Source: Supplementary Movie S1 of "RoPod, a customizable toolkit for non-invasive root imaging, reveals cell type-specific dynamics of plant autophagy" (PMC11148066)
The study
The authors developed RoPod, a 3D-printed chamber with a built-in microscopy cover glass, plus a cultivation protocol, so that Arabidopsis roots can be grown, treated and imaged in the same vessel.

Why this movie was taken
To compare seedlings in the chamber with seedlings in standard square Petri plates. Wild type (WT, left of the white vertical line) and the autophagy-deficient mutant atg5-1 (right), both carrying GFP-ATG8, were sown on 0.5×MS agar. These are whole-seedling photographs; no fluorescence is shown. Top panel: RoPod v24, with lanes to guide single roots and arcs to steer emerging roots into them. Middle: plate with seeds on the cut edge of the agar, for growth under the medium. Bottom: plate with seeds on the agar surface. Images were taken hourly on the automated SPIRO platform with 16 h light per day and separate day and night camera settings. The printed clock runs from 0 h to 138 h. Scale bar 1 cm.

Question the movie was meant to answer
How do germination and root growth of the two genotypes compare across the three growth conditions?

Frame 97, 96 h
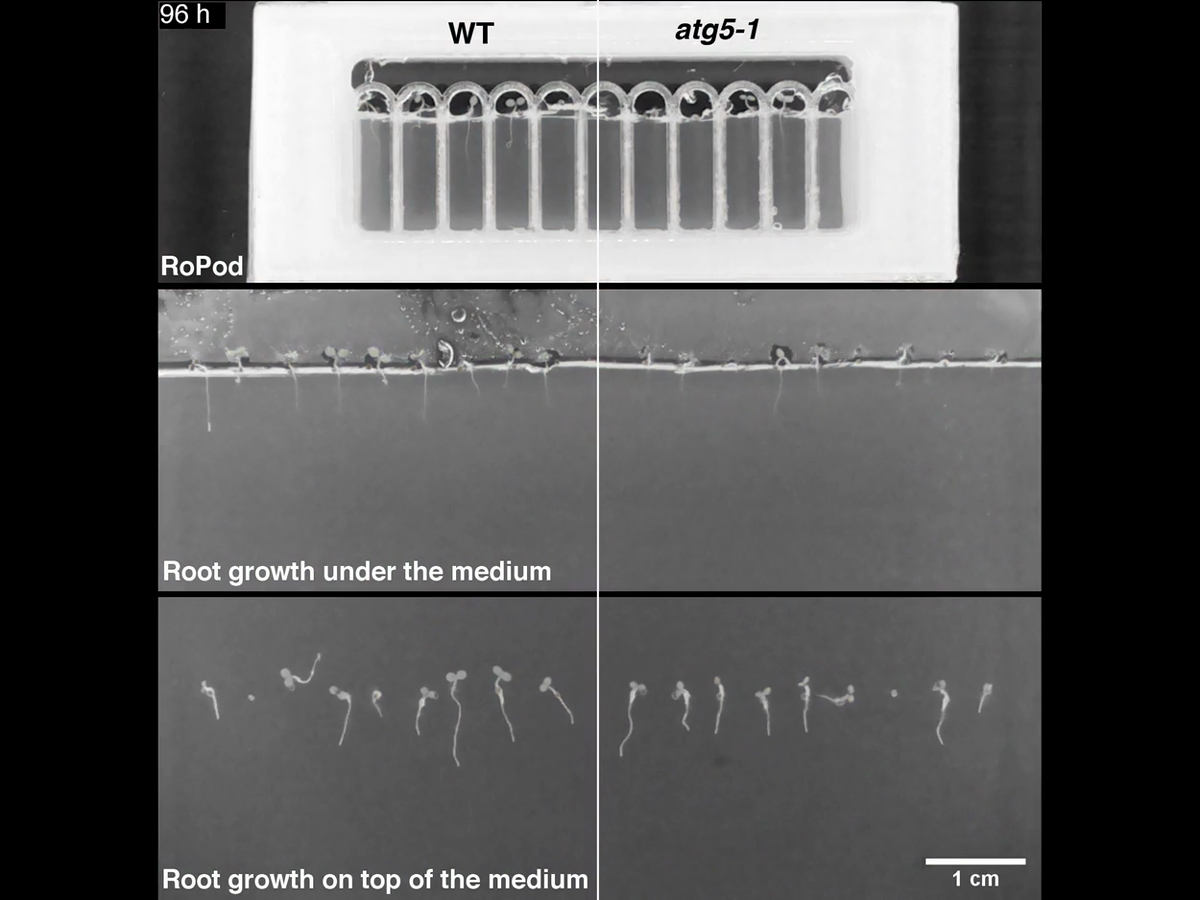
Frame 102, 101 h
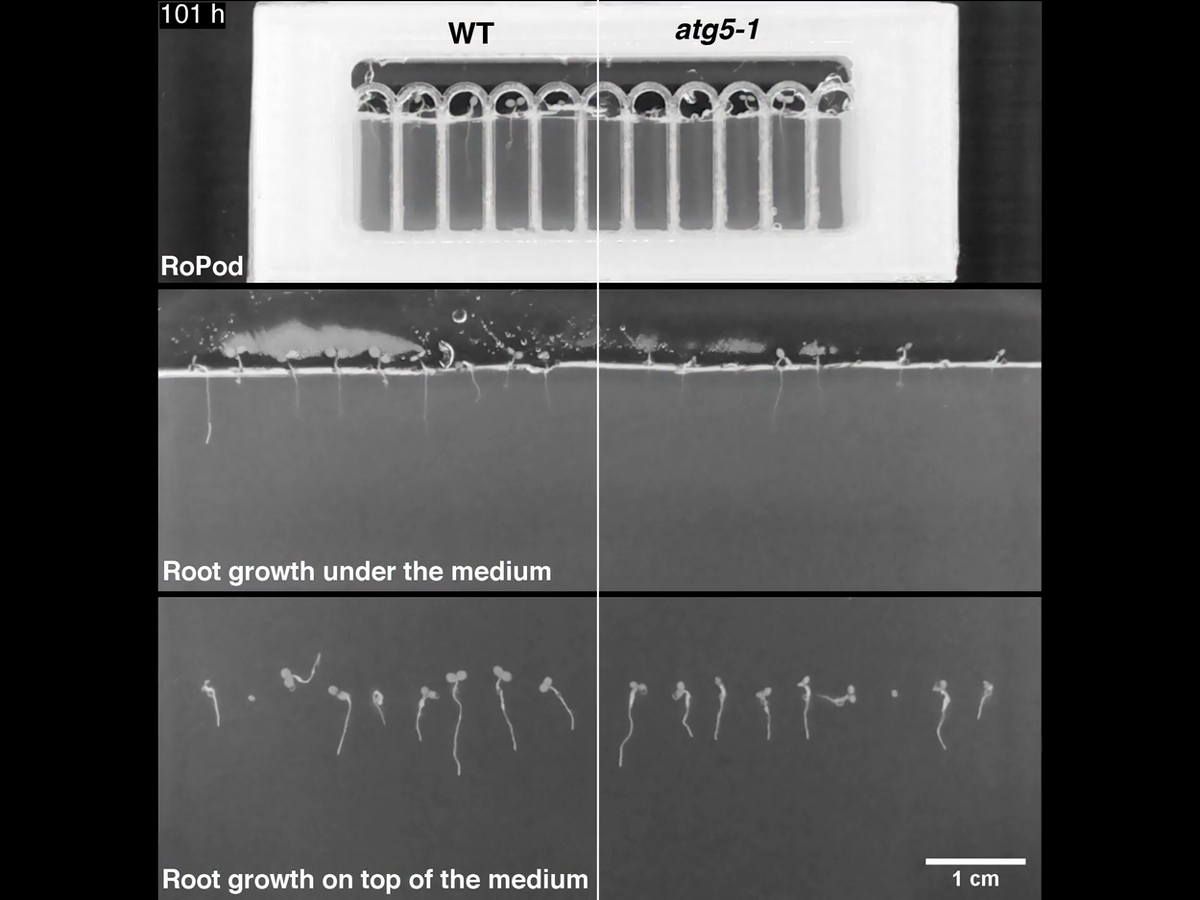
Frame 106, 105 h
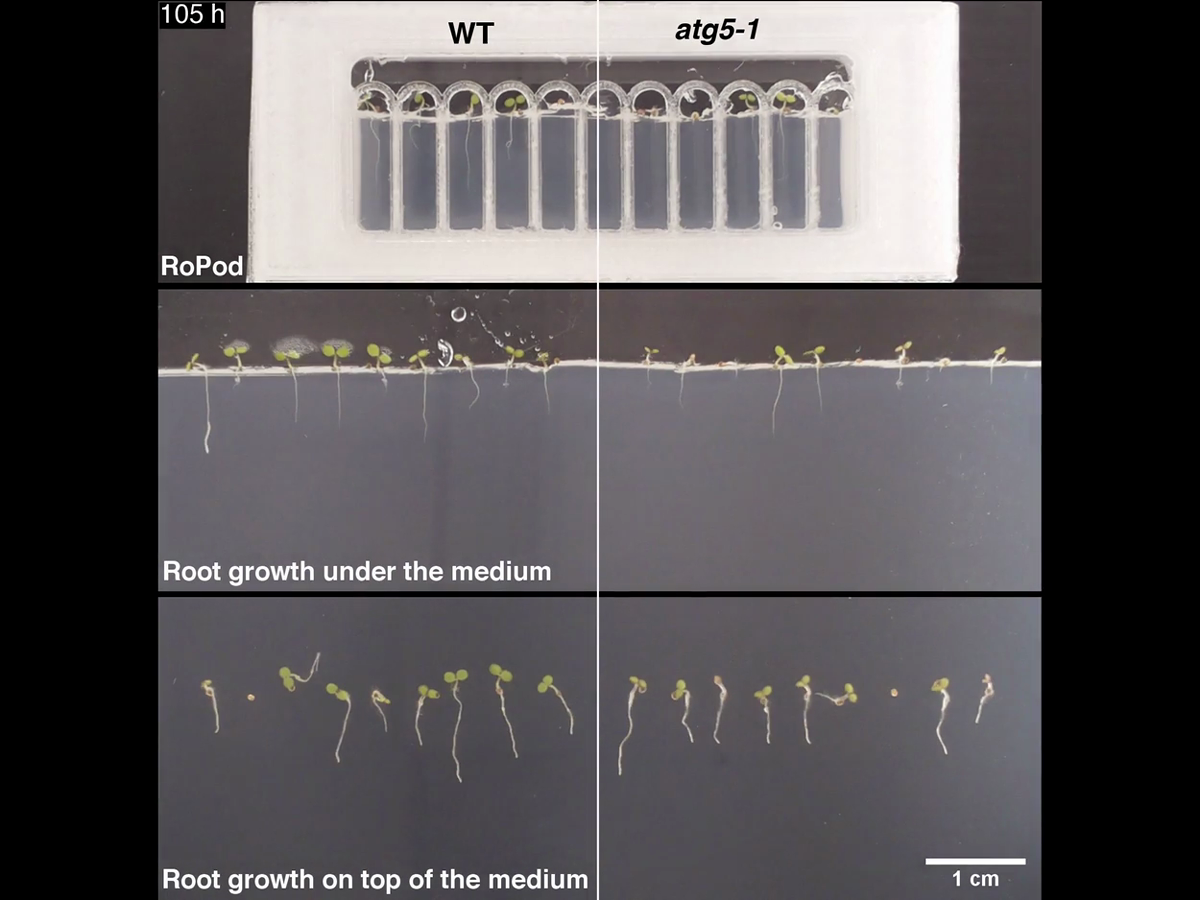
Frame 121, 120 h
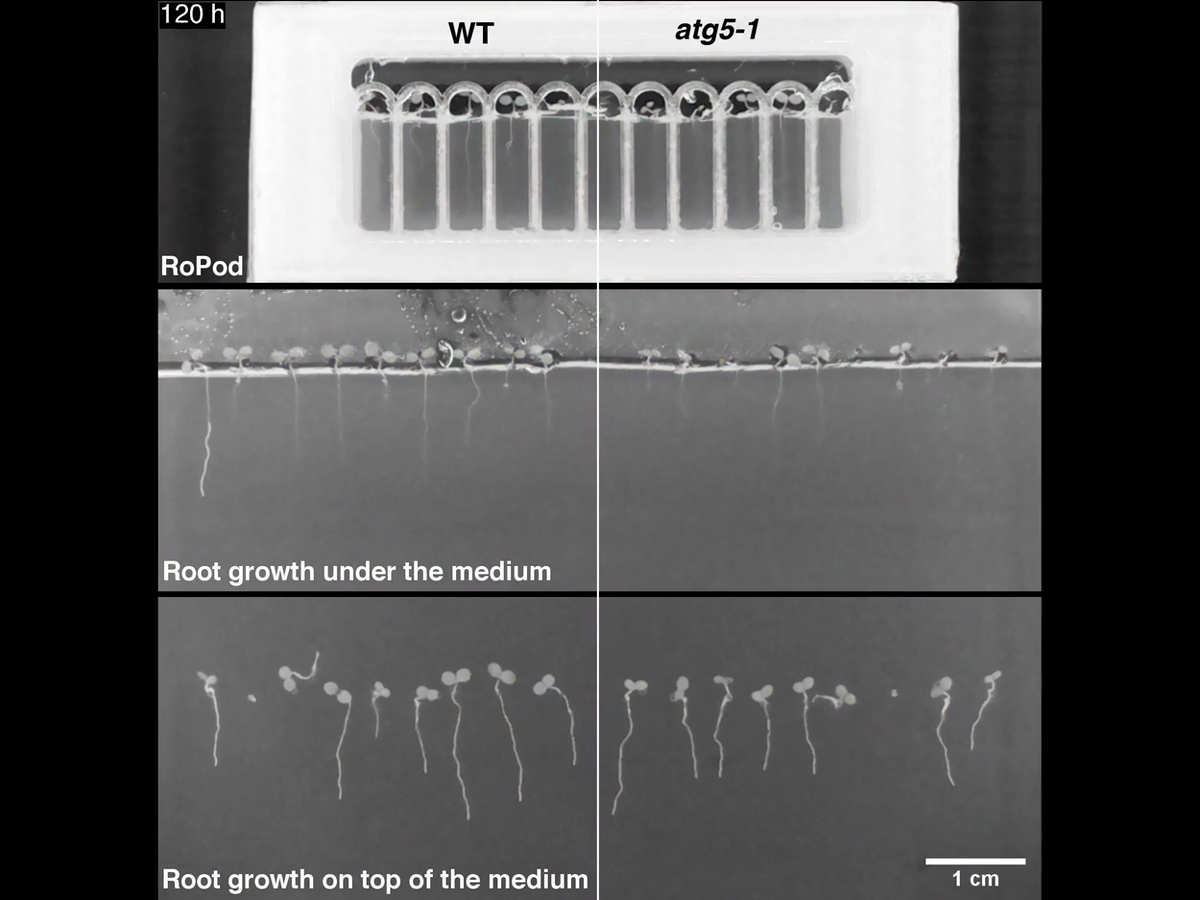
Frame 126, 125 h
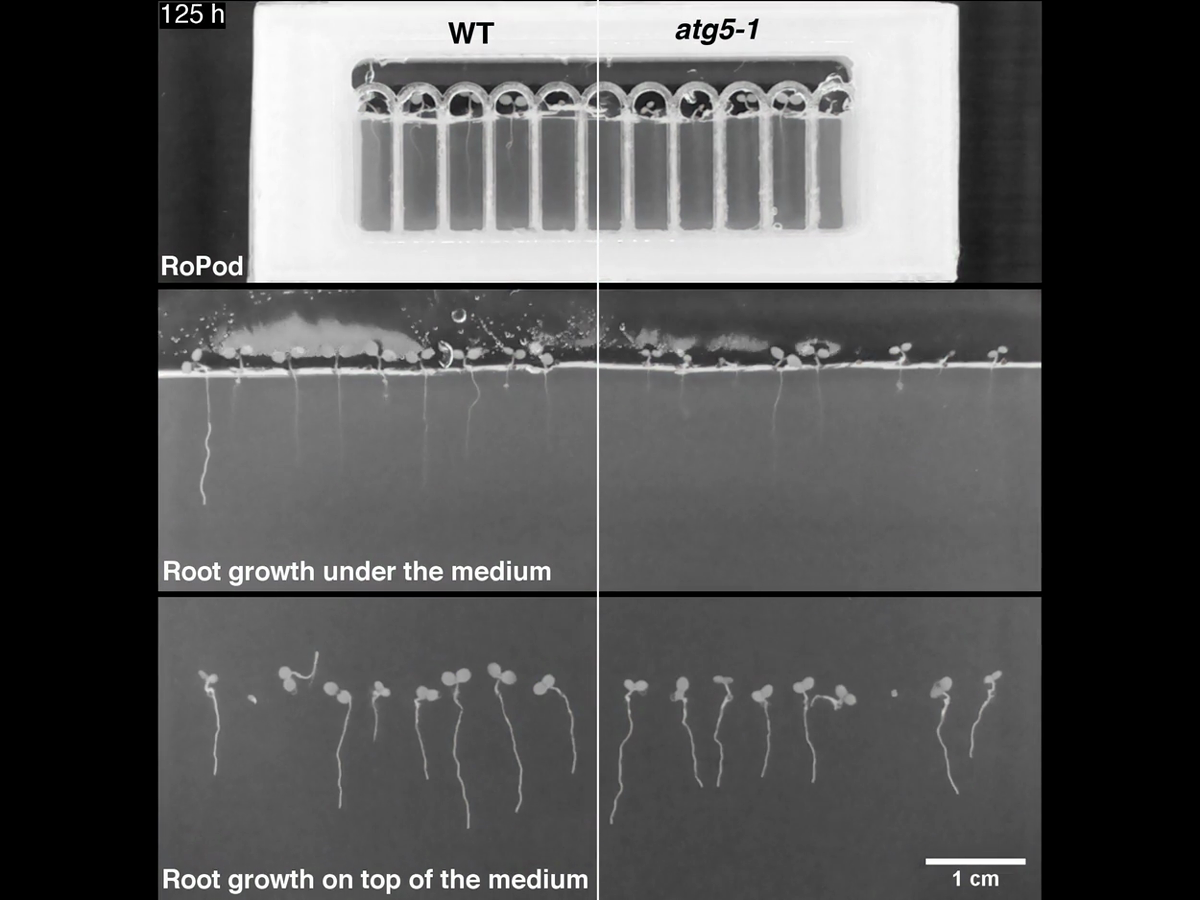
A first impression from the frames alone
Several mutant roots inside the agar stay short and end in a pale knot, while their cotyledons open and green. Seen: the third seedling from the outer edge has a short root ending in a pale blob by about 94 h. The blob stays at nearly the same depth (roughly 2 mm) to 138 h, while its cotyledons open and its two leading siblings add many millimetres. By 130-138 h, three other mutant roots also end in small pale thickenings, and the second appears to have descended before doing so. The notes attribute short mutant roots to late establishment, but a root held at one depth for over 40 h suggests arrest or diversion. Inference: the tip may have coiled, made a dense root-hair tuft as elongation stopped, entered a liquid or air pocket, or left the agar plane. An interaction between loss of ATG5 and growth inside agar (mechanical resistance, low oxygen) is possible. The wild-type roots are too faint in these images to exclude the same structure there.

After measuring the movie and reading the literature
Roots knot up under agar in both genotypes
On one plate, 8 of 17 seedling roots growing into a cut agar edge formed a small knot within a few millimetres and stalled there, three of them later growing on, and this happened in wild type (3 of 9) as well as in the autophagy mutant (5 of 8), so it may be a feature of this way of sowing.

The cause of these knots could not be tested: there is one plate, one camera face and too few pixels to tell a coil from a root-hair tuft in each knot. What can be settled is whether the knot is real, and whether it belongs to the mutant.

It is real. On the cut-edge plate, 8 of 17 roots form a pale knot within a few millimetres of the edge. The first reader's mutant root is straight at frame 83, kinks and turns back by 89, closes into a curl by 95 and is a ball by 106-119. Its tip sits about 2 mm deep, moving 0.007 mm/h at frames 108-119, when straight siblings move at about 0.20-0.26 mm/h. The outermost mutant root, which the reader listed, is straight.

It is not the mutant's own. With contrast raised and late frames averaged, three of nine wild-type roots carry knots against five of eight mutants (P = 0.35). That meets the reader's test for refutation in kind, though eight or nine roots cannot exclude a modest mutant excess. Nor is it always arrest: three of eight knotted roots, including the reader's, later send a root onward.

Curling is my best explanation, at about 0.6. It was followed stepwise in one plate root, and in one wild-type RoPod lane that hooks at frame 89, closes a loop by 93 and has grown on by 106. Four blobs stay unresolved. That the gel-plastic junction is responsible is inference. Most knots lie near the edge, but one mutant knotted about 4.5 mm down, and the pale patches that look like lifting gel open after the knot they adjoin and only on the wild-type half.

The paper does not mention knots in the passages and supplement pages read. Fig. 1i shows about eight very short wild-type roots of 18 under the medium, against two of 20 in atg5-1. The movie leans the other way, with more short mutants at 138 h. Later escape or the second experiment might reconcile the two; neither was tested.

The nearest paper opened, PMC13436564, sows seeds on cut agar and finds that roots failing first entry are retarded while those that enter grow comparably. Small helices in agar (PMC9232541) and coiling on horizontal plates (PMC7288464) are also in print. What remains is the hourly record of knot, stall and occasional escape, useful mainly as a warning that under-agar root lengths may mix trapped and free roots.

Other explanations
1. Loss of ATG5 raises the chance of knotting (about 0.15). For: 5/8 v 3/9, and 3 mutants (M1, M3, M7) against 1 WT (W8) end within about 2.5 mm of the edge at frame 139. Against: WT has the full structure, P = 0.35, and the day-7 plot has about 8/18 very short WT roots against about 2/20 atg5-1 (P = 0.027 on points read by eye). Movie and plot point in opposite directions.
2. Slowed or arrested root with a terminal root-hair tuft, no coil (about 0.2 overall; cannot be excluded in W8, M1, M2, M3). Against as a general cause: M6 curls, and W2, M6, M7 resume.
3. Root turning along the camera axis or against the plastic, seen end-on (about 0.15, overlaps with curling). Cannot be separated with one view.
4. Bubble or debris with a root passing behind (under 0.05): each knot appears where a tip arrives; static specks near M7 and M8 never change.
5. Late establishment alone (under 0.05 for M6, W2, W5, W8, which emerged early and then stalled); it contributes in M3 and M7.
6. Low oxygen: untested; neighbours in the same gel grow on.

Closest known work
Nearest, PMC13436564 (opened): seeds on a cut agar surface of vertical plates; roots failing first entry are strongly retarded, those that enter grow comparably. Same geometry and bottleneck; differs in 1.2-2% agar, cuticle mutants, and failure at entry rather than a curl a few mm inside. Left as new: the time course of knot, stall and resumed growth (3 of 8) at a gel-plastic edge.
PMC9232541 (opened): helical root growth in 0.5-1.2% agar, helix diameter about 0.25-0.28 mm in the 0.8% values seen; regular helix, no stalled knot.
PMC7288464 (opened): root coiling on horizontal plates; same loop form, different orientation.
PMC8651006 (opened): roots slow and bend in steps at a barrier; no knot.
PMC7966703 (opened): WT roots unable to enter hard gel spring up; at the surface.
PMC9245187 (opened): atg5-1 root cap cell detachment; no coiling in the passages read.
PMC8912881 (opened): aux1 penetration assay; no knot in the passages read.
PMC4753853 (abstract opening only): root-hair anchorage helps maize roots penetrate.

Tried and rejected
Mutant-specific knot: unsupported. Permanent arrest of M6: rejected. Drift artefact: rejected. Debris: rejected except static specks by M7 and M8. High-threshold automatic tips gave false retreats at night; replaced by a smoothed lower threshold and kymographs, which follow the straight controls. M8's late rate and the exact reach of M6's faint continuation are unreliable in automatic tracking (a check stops short of what the kymograph shows). Lifting patches as cause of all knots: not supported. Surface-row and RoPod comparison was by eye, not measured.

